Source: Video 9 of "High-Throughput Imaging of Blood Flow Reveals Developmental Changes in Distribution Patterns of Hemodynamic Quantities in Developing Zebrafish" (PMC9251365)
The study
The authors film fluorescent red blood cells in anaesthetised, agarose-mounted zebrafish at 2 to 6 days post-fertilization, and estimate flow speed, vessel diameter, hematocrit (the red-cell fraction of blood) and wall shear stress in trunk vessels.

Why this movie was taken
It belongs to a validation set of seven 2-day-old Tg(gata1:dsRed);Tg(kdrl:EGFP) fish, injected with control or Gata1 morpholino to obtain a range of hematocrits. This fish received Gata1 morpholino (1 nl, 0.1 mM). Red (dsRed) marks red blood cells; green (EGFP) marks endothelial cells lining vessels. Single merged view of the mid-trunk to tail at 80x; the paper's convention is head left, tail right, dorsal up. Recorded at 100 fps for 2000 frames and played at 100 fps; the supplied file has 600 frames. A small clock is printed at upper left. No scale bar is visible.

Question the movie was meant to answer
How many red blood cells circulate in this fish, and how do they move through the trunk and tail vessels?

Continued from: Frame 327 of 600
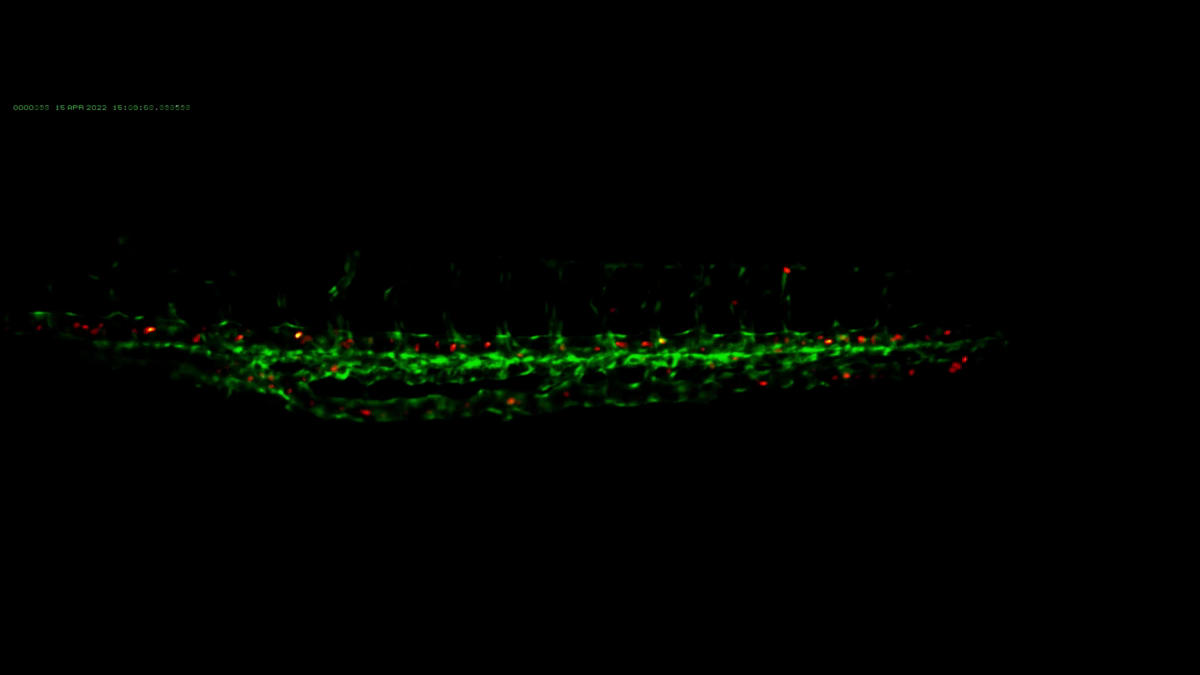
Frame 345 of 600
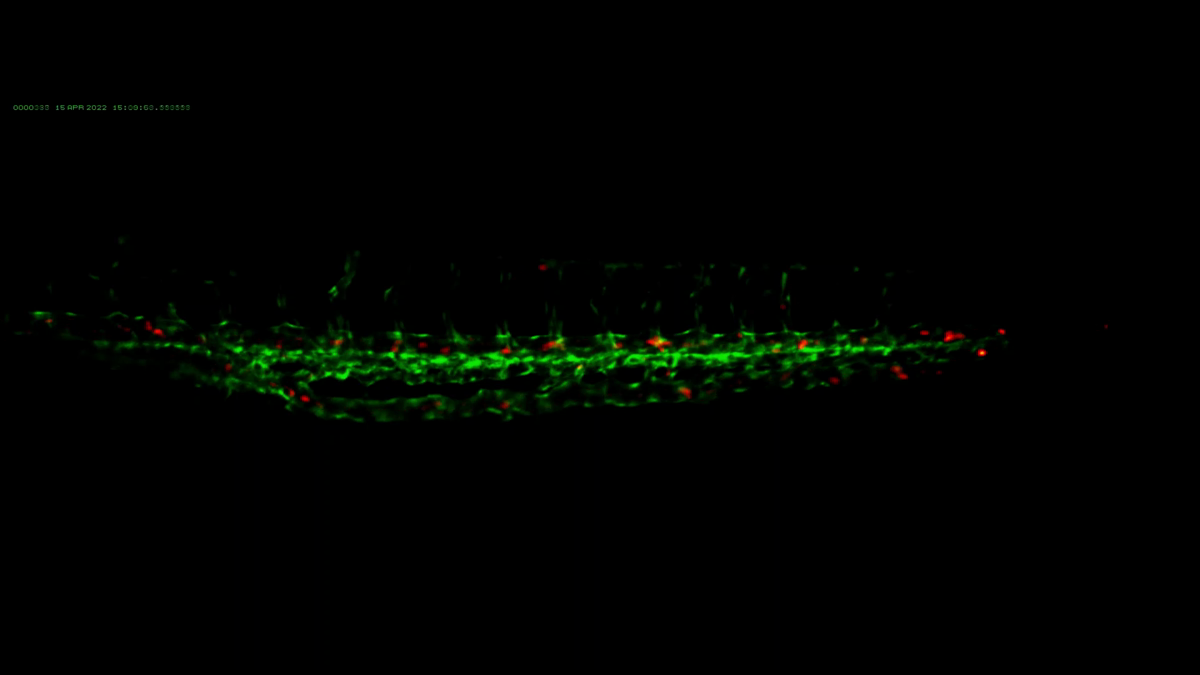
Two heartbeats, about 0.4 s apart, push red cells through the tail turn. Over roughly 0.6 s, red cells in the posterior aorta first creep, then surge tailward, slow almost to a stop, and surge again as the interval ends, drawn out into streaks that probably reflect motion blur. Between the beats they bunch at the bend, then round it as a spaced file running headward in the vein. The bunching is brief and clears, so it looks like diastolic slowing rather than a blockage. Another aortic group is approaching at the end.

Several cells also lie between aorta and vein ahead of the tip, which further supports the shortcut, though individual crossings are hard to match.

The suspected side loop now holds up. The faint cell climbs its intersegmental artery, shifts tailward along the dorsal longitudinal vessel, and starts down the posterior intersegmental vein behind the previous cell, which speeds up with the first beat as it descends and disappears near the main vessels. Farther headward, another faint cell climbs a mid-tail vessel and also turns tailward, so arterial feeding of these loops is not confined to one segment.

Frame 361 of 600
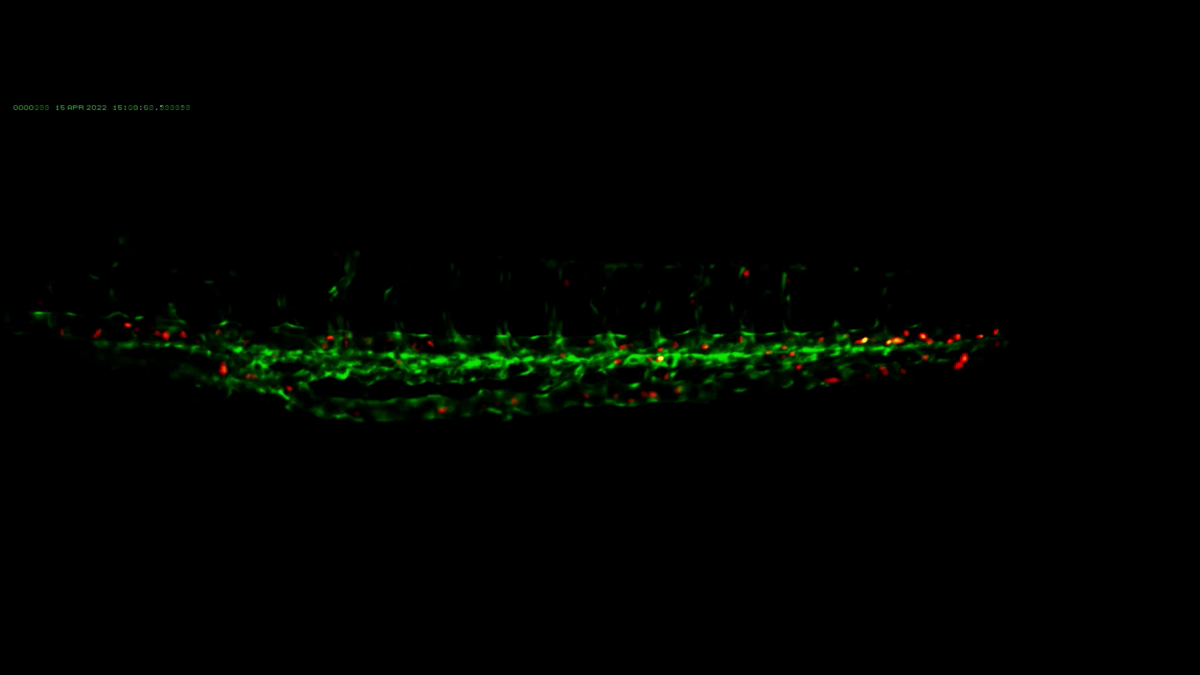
The heart drives a further pulse through the tail 0.39 s after the last one, about 155 beats per minute. The previous batch rounds the bend and becomes a spaced file of red cells running headward in the vein, which slows by mid-interval. Aortic cells then draw out into streaks again, a new pair rounds the turn, and venous cells regain speed slightly later. That again fits a slightly delayed, damped venous pulse.

The arterial limb restocks meanwhile. By the end, a larger, single-file train fills the posterior aorta and another group enters the anterior aorta, so delivery remains batchwise.

A bright cell climbs the vessel just headward of the posterior intersegmental vein and nears the dorsal longitudinal vessel, confirming that vessel as an artery. Farther headward, the mid-tail cell that turned tailward starts down the next vessel, probably a vein, and a second faint cell appears near its top by the end.

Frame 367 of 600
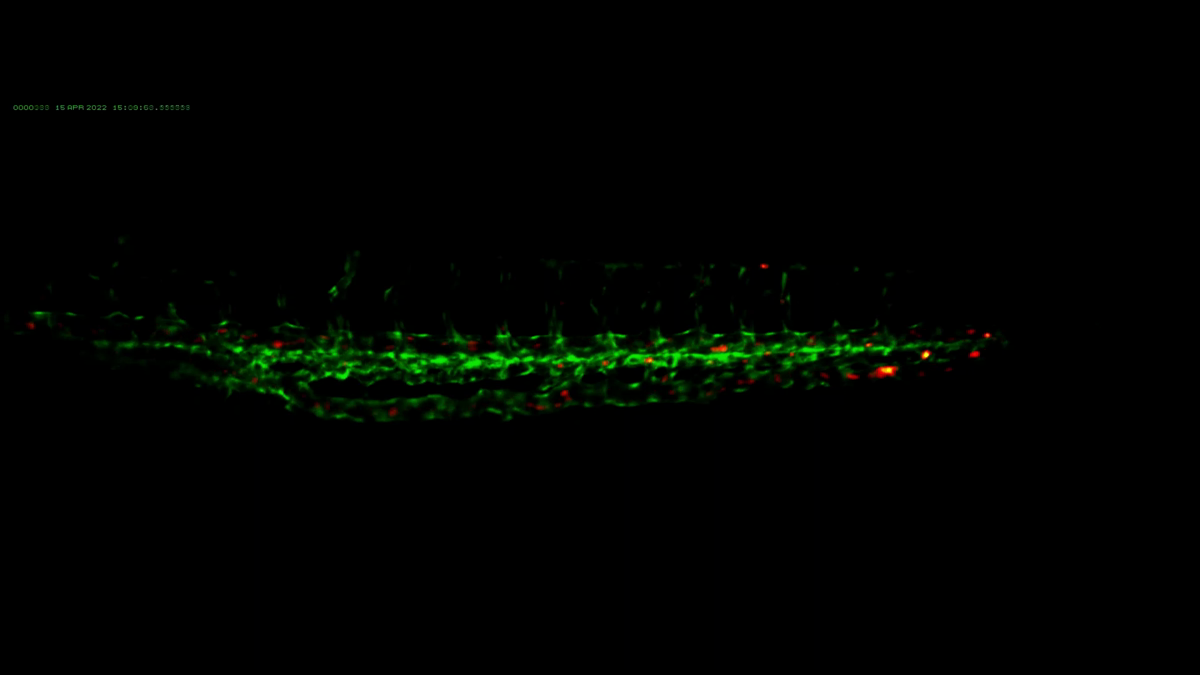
The shortcut ahead of the tail tip now carries a file of red cells, which settles that it is a perfused connecting channel. Cells leave the posterior aorta, turn ventrally one behind another, and by late in the interval form a nearly continuous string into the vein. Neighbouring aortic cells continue toward the tip, so the stream divides, probably by local resistance and each cell's position in the aorta.

The two routes rejoin: the pair that had rounded the bend moves headward and meets the channel's cells at its mouth, forming a compact cluster that then moves on. The meeting happens in diastole, when aortic cells barely creep and the vein is slow, so small batches can be regrouped downstream as well as delivered by the heart.

The next beat arrives at the end. Aortic cells go from steps of about a tenth of a somite length to nearly a whole one, and the cell in the dorsal longitudinal vessel jumps ahead too, so the pulse reaches the side loops.

The posterior aortic train thins as it drains, while the anterior group advances and spreads out. The cell that climbed the intersegmental artery now turns tailward toward the posterior intersegmental vein, repeating the earlier loop.

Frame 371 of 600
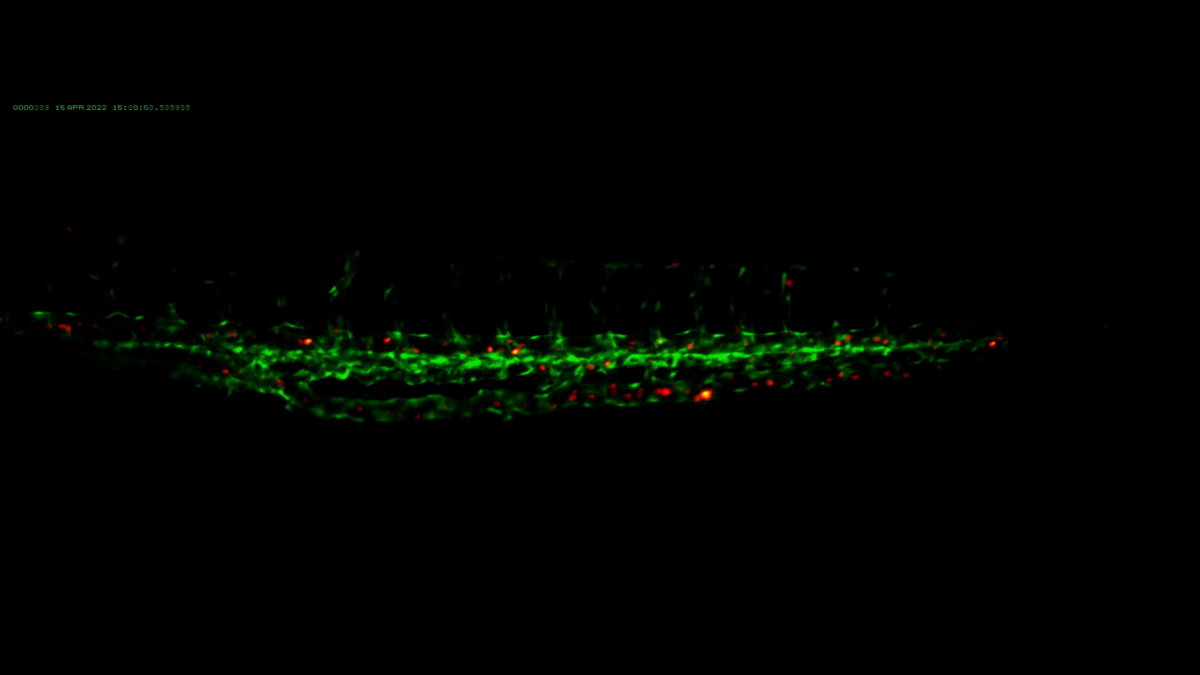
The cluster regrouped at the channel mouth now rides headward through the ventral plexus as a unit, covering nearly four somite lengths in roughly 0.13 s on the systolic push. It stays tight except for a brief stretch into an arched string where the vein itself bends dorsally, a bend every venous cell follows, so the string reflects the path and fast motion rather than separate routes. A batch can therefore stay together after the two routes rejoin. The channel itself empties, and a spaced file of red cells follows in the posterior vein.

Posterior aortic cells hold their speed for most of the interval, then drop to less than half in the last step. The cluster's last step is only modestly shorter than its average before it, so the vein keeps more of its pace as the aorta relaxes. This fits the delayed, damped venous pulse. The anterior aortic group spreads tailward.

The dorsal longitudinal cell reaches the posterior intersegmental vein and starts down, completing the turn predicted earlier. A faint cell ahead of it descends and is lost from view.

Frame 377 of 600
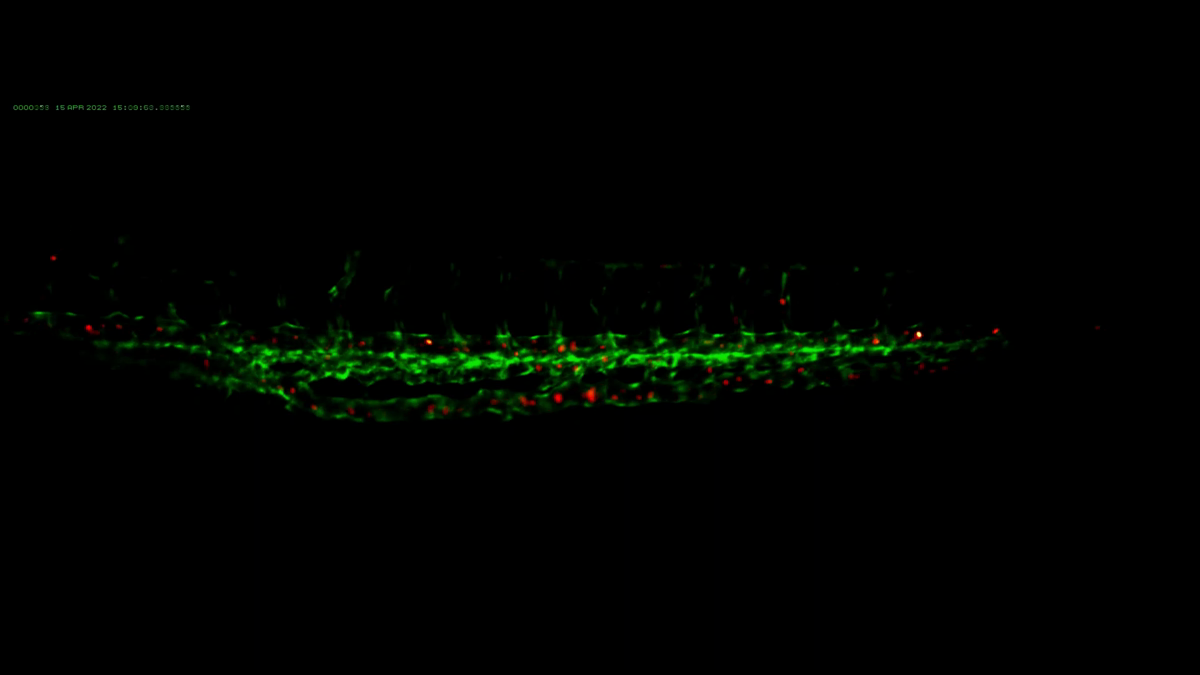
The heart appears to be between beats, so aortic flow fades almost to a stop while the vein keeps draining. Over roughly 0.2 s, an anterior aortic red cell takes two long tailward steps, then barely creeps; posterior aortic cells slow too. The cluster in the ventral plexus still runs headward by about two somite lengths, keeping roughly half its pace until a final step of about one-third. Uneven sampling would affect both vessels alike, so the difference supports a damped venous pulse, probably sustained by recoil of stretched vessels. The aortic cell's slightly longer last step is too small to call a new beat.

The cluster stays together but dims, so its cells may be spreading or leaving focus.

Between the main vessels, one cell hardly moves and another drifts slowly headward, so some plexus channels are nearly stagnant or hold adherent cells. The posterior intersegmental venous cell descends ever more slowly, while a faint dorsal longitudinal cell creeps headward.

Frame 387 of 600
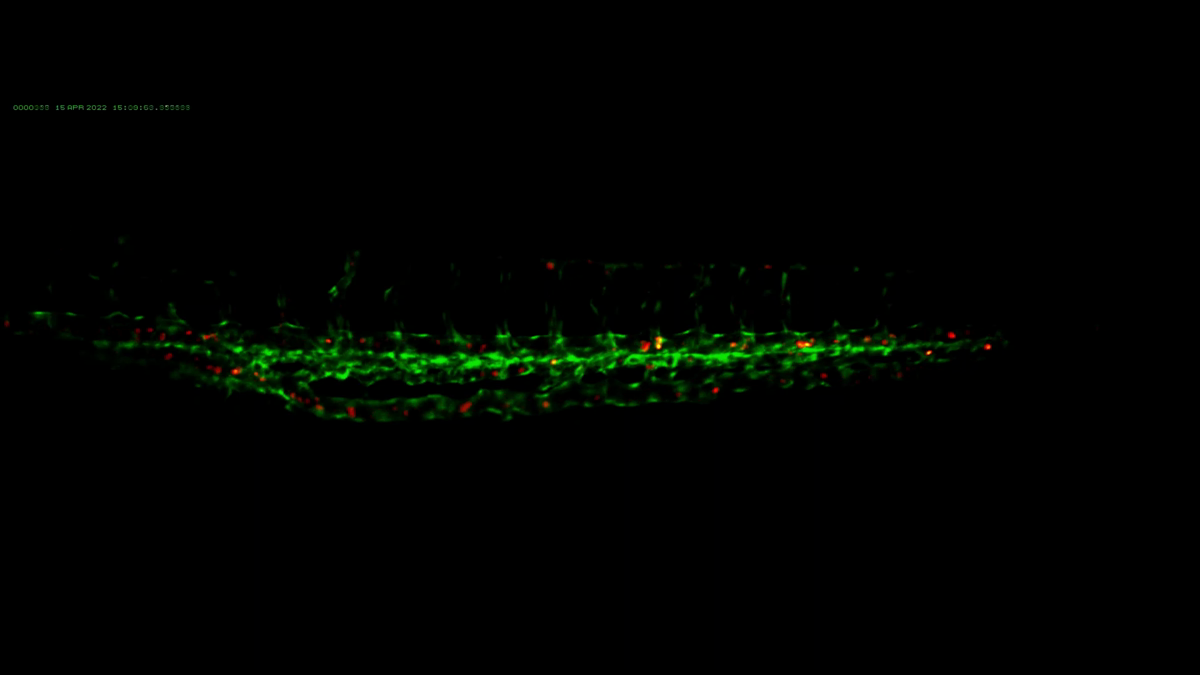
The heart delivers a new beat, which ends the near-standstill of the last note. Aortic cells surge first, while the vein is still at its slowest for one or two further frames; then the vein surges too, roughly 0.05 s behind. A compact batch of red cells enters the anterior aorta on this push and then brakes: over the last 0.15 s or so, its steps shrink to almost nothing, and cells farther back slow to less than half. Over the same period venous cells slow as well, but only to about half or two-thirds of their pace, and by the end they still move several times faster than the aortic batch. The venous pulse is therefore later and gentler, not opposite in sign, probably because stretched vessel walls recoil and keep draining blood between beats.

The ventral plexus cluster is no longer recognisable. Its cells probably spread into the loose file now leaving through the forward vein, so regrouping is temporary.

At the tail turn, one cell nearly stalls, then starts round. The posterior intersegmental venous cell is lost from view. Another cell moves tailward along the dorsal longitudinal vessel toward that vein, slowing with the aorta, so the pulse reaches the side loops. Farther headward, a cell climbs into the dorsal longitudinal vessel and also moves tailward.

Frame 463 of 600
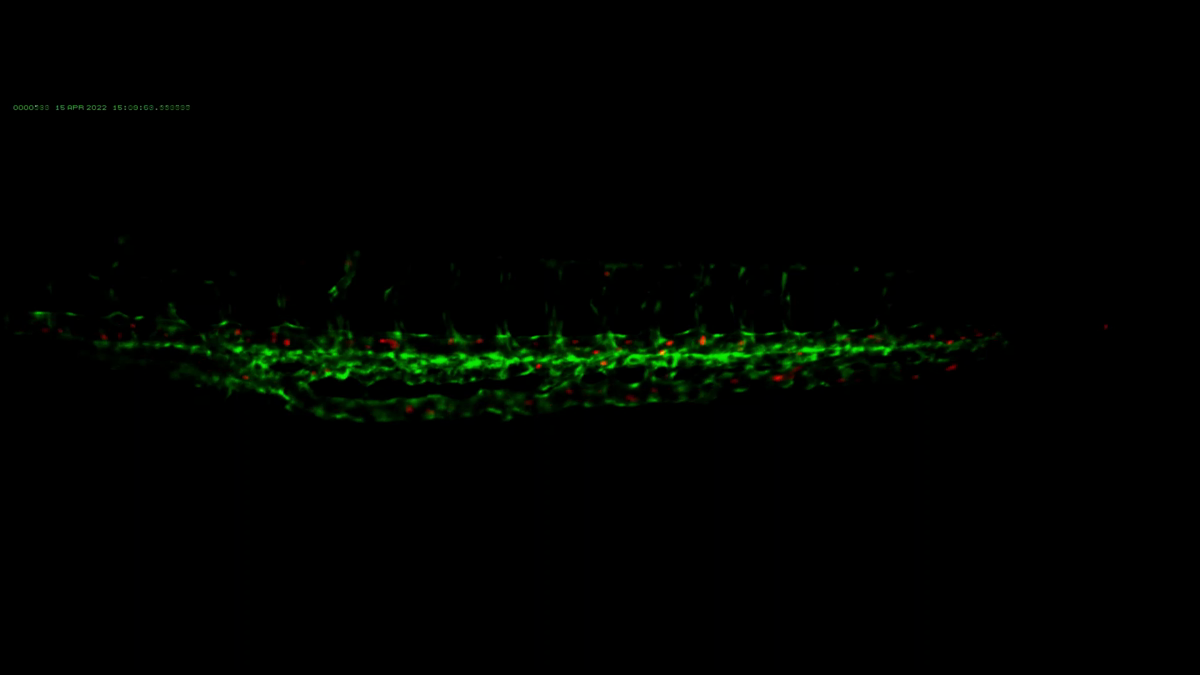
The heart keeps the posterior aorta supplied for another roughly 2.5 s. It holds small groups of red cells throughout, as it has all along, and spaced cells occupy the posterior vein for most of the time. The forward ventral plexus, well stocked at the start, ends with only a few. Since vessel outlines hold steady and the beat continues at about 0.4 s, this probably reflects uneven cell spacing rather than altered routes.

The shortcut ahead of the tail tip passes at least one cell on nearly every beat, so it is a steady second route from aorta to vein.

A cell just below the posterior aorta stays nearly fixed for about 1.5 s, then leaves, and a dimmer one soon holds there for a further 0.7 s. The spot lies close to where the posterior intersegmental vein reaches the plexus. Repeated holding at one place supports a narrow or nearly stagnant channel more than an unusually sticky cell.

Side loops remain sparse. Late on, a cell climbs an intersegmental artery, moves headward about two segments in the dorsal longitudinal vessel and starts down a mid-tail vein as the interval ends.

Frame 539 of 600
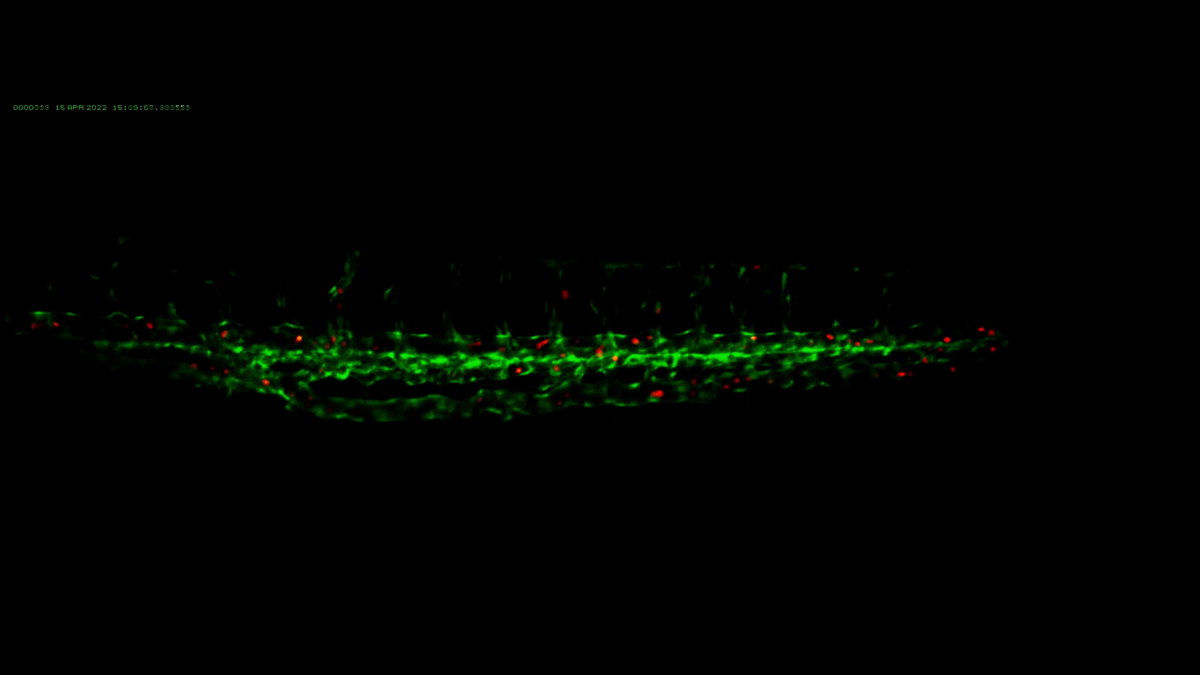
The heart keeps this thinned blood moving in overlapping batches for another roughly 2.5 s, about six beats. A dense group of red cells in the posterior aorta spreads toward the tip, cells gather at the tail turn, and spaced cells and a compact cluster then appear in the vein. A second group reaches the turn at the end, so the bend keeps clearing.

Side loops are busier. In one mid-tail intersegmental vessel, cells descend one behind another, each moving in steps that follow the beat, so this is a vein. A more anterior vessel also carries a cell downward. In the mid-tail artery where a cell had been lodged at the start of the recording, another enters from the aorta and stops at almost the same level.

Between the main vessels, one cell arrives with a beat, then moves headward by only about a fifth of a somite length in some 1.6 s while others stream past. It is nearly still for the first second or so before edging on. This fits brief lodging or a nearly stagnant channel better than steady rolling on endothelium. Not every dsRed cell in view is therefore freely circulating.

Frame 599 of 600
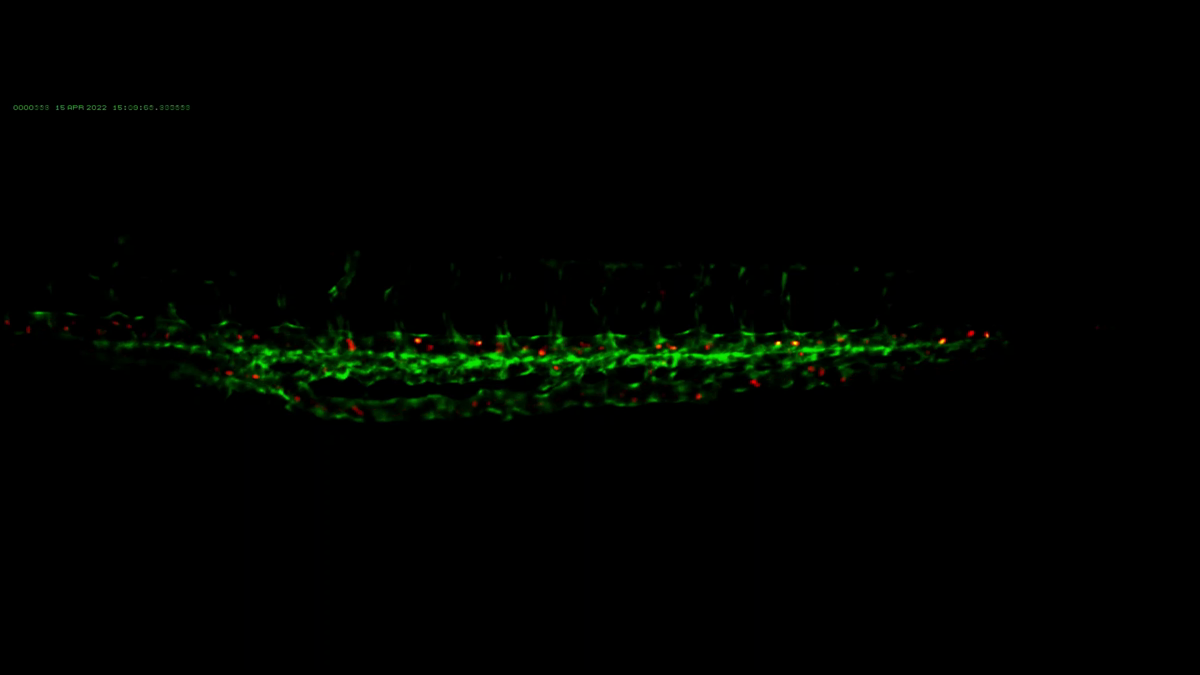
The heart passes more batches through the tail circuit and ends the recording, roughly 2 s later, with the blood still moving and still thin. Red cells collect in the posterior aorta, then string out around the tail turn, which fills and clears twice. Elongated cells or pairs lie in the posterior vein and a loose file occupies the ventral plexus farther headward. The bend ends with only a few cells while spaced cells restock the aorta, so there is no blockage. The beat holds its spacing near 0.4 s to the end.

Side loops stay open but end nearly empty of cells. The cell in the posterior dorsal longitudinal vessel moves tailward and descends the posterior intersegmental vein, while another climbs the neighbouring artery and follows it, so this loop keeps its direction. In the mid-tail artery, the caught cell shifts upward a little with one beat, then stalls again for about 1.4 s.

Overall, several dozen visible cells circulate in uneven batches through a stable vascular bed. Partial Gata1 loss probably reduced their supply, although dimmed reporter and hidden cells mean that the visible count cannot give the exact reduction.

